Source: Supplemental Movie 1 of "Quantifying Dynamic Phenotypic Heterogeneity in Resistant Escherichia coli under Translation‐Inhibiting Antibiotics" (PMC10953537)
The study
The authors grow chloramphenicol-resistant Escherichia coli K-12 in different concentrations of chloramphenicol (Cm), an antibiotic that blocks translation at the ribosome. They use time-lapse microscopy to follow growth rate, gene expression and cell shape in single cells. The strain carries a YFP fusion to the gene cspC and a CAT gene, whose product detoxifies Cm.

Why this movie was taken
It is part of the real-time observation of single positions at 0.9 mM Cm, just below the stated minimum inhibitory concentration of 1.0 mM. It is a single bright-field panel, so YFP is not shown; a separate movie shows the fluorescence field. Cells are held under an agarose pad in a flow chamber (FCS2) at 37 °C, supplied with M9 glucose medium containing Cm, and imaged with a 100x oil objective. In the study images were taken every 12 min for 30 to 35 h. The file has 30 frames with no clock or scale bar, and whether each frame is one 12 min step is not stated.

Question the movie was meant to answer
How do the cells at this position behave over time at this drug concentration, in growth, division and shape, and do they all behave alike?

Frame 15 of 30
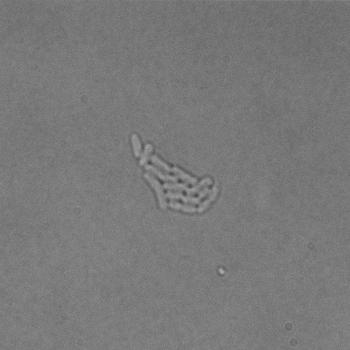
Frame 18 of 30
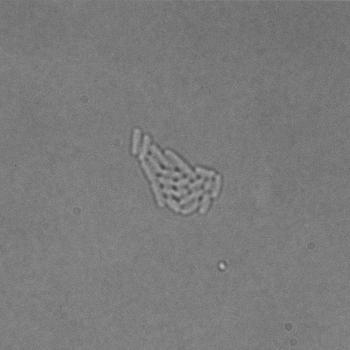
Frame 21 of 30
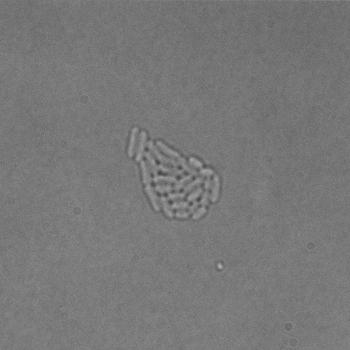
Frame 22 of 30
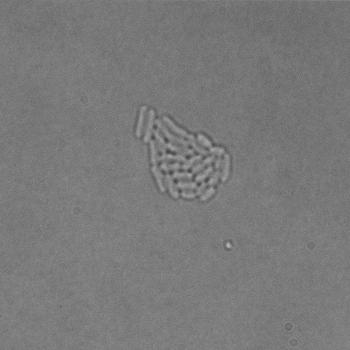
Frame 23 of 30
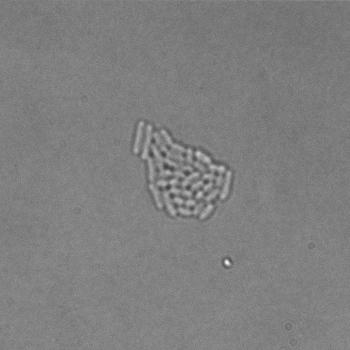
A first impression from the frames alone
The old-pole sister grows slowly and does not divide, while its new-pole sister beside it does. The outermost rod separates from its sister around frame 12-13 as the slightly longer of the two. By about frame 20 the shorter sister has caught up. The sister then kinks and reads as two cells by frames 25-26. The outer rod stays unbroken to frame 30, at roughly 1.6 to 1.8 times its length at birth (estimated from the close-ups), while relatives near the base divide repeatedly. The sisters lie side by side, so local drug, nutrient and pad conditions should be similar. The outer rod keeps the founder's end and its sister keeps the newly made pole. In other work, old-pole E. coli can grow more slowly under stress. A CAT or ribosome difference fixed at division and amplified by the Cm-CAT feedback is my inference. This is one pair, so chance is a live alternative.

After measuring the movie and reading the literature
Tip cell divides later than its sister
In one E. coli microcolony close to the stopping dose of chloramphenicol, the outermost cell of one sister pair lengthens somewhat more slowly than its sister and has not divided when the film ends, but one pair, with the founder's other old-pole line still dividing, cannot show that inheriting the old pole is the cause.

The test this idea needs, many old- and new-pole sisters with and without drug and a reading of CAT, cannot be run on these files. What follows is one pair in one colony.

The event is real. The cell at the narrow tip keeps one of the founder's ends, and its line splits at frames 9 and 12. The sisters then lie side by side. The outer rod grows from about 20 to about 36-38 pixels by frame 30. The sister constricts at mid-cell from frame 25. The profile test that finds her septum finds no lasting mid-cell dip in the outer rod; it does give off-centre dips at frames 14 and 22, and frame 29 is too defocused to read.

'Slow' is moderate. In frames 18-25 the outer rod elongates 22% more slowly by one reading and 28% by the other, where the intervals just overlap. It is slower than the colony (about 11 frames per doubling), while the sister matches it. After frame 25 the colony slows. By one reading both sisters then slow equally; by the other the outer rod still lengthens and the divided sister does not. 'Does not divide' is best read as 'has not yet divided': in focused late frames the outer rod is 36-37 pixels, or 37-39 by hand, against the sister's 37-38 at constriction.

The cause is untested. For old-pole ageing, growth and YFP both differ in the expected direction, with the outer rod about 13% dimmer in frames 18-28. Against it, YFP was equal at frame 13, the same line cycled in three frames one generation before, and of the founder's two end lines one divides near frames 12, 16 and 25-26 (followed by eye). A rod beside that cell looks undivided from frame 20 to 30, but its parentage is uncertain and I do not count it. The outer rod's exposed position could explain part of the dimness.

The other movies give no scorable pair. In the parts and figures I opened (Figs 2, 3, 4, S8), the source paper reports fast and slow cells together and persistent states, not poles. Figs 1 and 5-7 were not viewed. Old-pole slowing is known: 2.2% on average in 7,953 pairs, with lower ribosome density in old daughters.

I favour ordinary variation exposed by a general slowdown (about 55%) over a pole contribution (about 30%). Whether chloramphenicol feedback enlarges the pole effect remains open.

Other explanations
1. Old-pole ageing contributes (about 30%). For: direction of growth (22-28% slower) and YFP (about 13% lower), and a known average effect. Against: known average is 2.2%; YFP equal at frame 13; the same line cycled in 3 frames before; 1 of 2 founder-end lines divides. Untested statistically.
2. Edge position or geometry (about 10%). For: neighbour on one side only, which can lower stray YFP; sister tilted at first. Against: the frame 18-25 difference appears with both lying flat.
3. CAT or ribosome difference fixed at division and amplified by feedback (about 5%). No CAT or ribosome reading; CspC-YFP equal at frame 13. Untested, not excluded.
4. Missed septum in the outer rod (unlikely): two off-centre dips do not persist; frame 29 is unreadable. Drift or splicing: rejected, the lineage is continuous and the debris moves with the colony.

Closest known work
PMC546039 (Stewart 2005, opened by passages; nearest): old-pole sisters grow 2.2% slower on average in 7,953 pairs, no drug. Same comparison; here one pair, under Cm, with a larger difference.
PMC11578582 (eLife 2024, opened by passages): old daughters elongate slower and have less ribosome density (new/old 1.08; 1.11 from old mothers).
PMC10953537 (source, opened): same strain, drug and movie; slow cells among dividing ones; no pole age.
PMC4694651 (abstract only): acid stress increases polar-ageing asymmetry. PMC6147132 (abstract only): minicells and streptomycin damage.
Left as new: only an untested idea, that Cm-CAT feedback enlarges the pole effect. I found no paper measuring it (title and abstract searches only).

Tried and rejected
Hidden septum in the outer rod: axis-profile test that finds the sister's; two off-centre, non-persisting dips (frames 14, 22), no mid-cell septum in focus. Growth by two length readings: same direction, different size (13-46% over 13-25, 22-28% over 18-25), overlapping intervals in some windows. YFP difference at birth: none at frame 13. Other founder end as control: divides. Its presumed sister as a reverse case: suggestive, not counted. Movies 3, 5, 6 for more pairs: pole age equal or unknown. My earlier reading that both sisters are in one slow dim state: withdrawn, since the sister grows at the colony's rate and both are near the colony YFP median until frame 22.

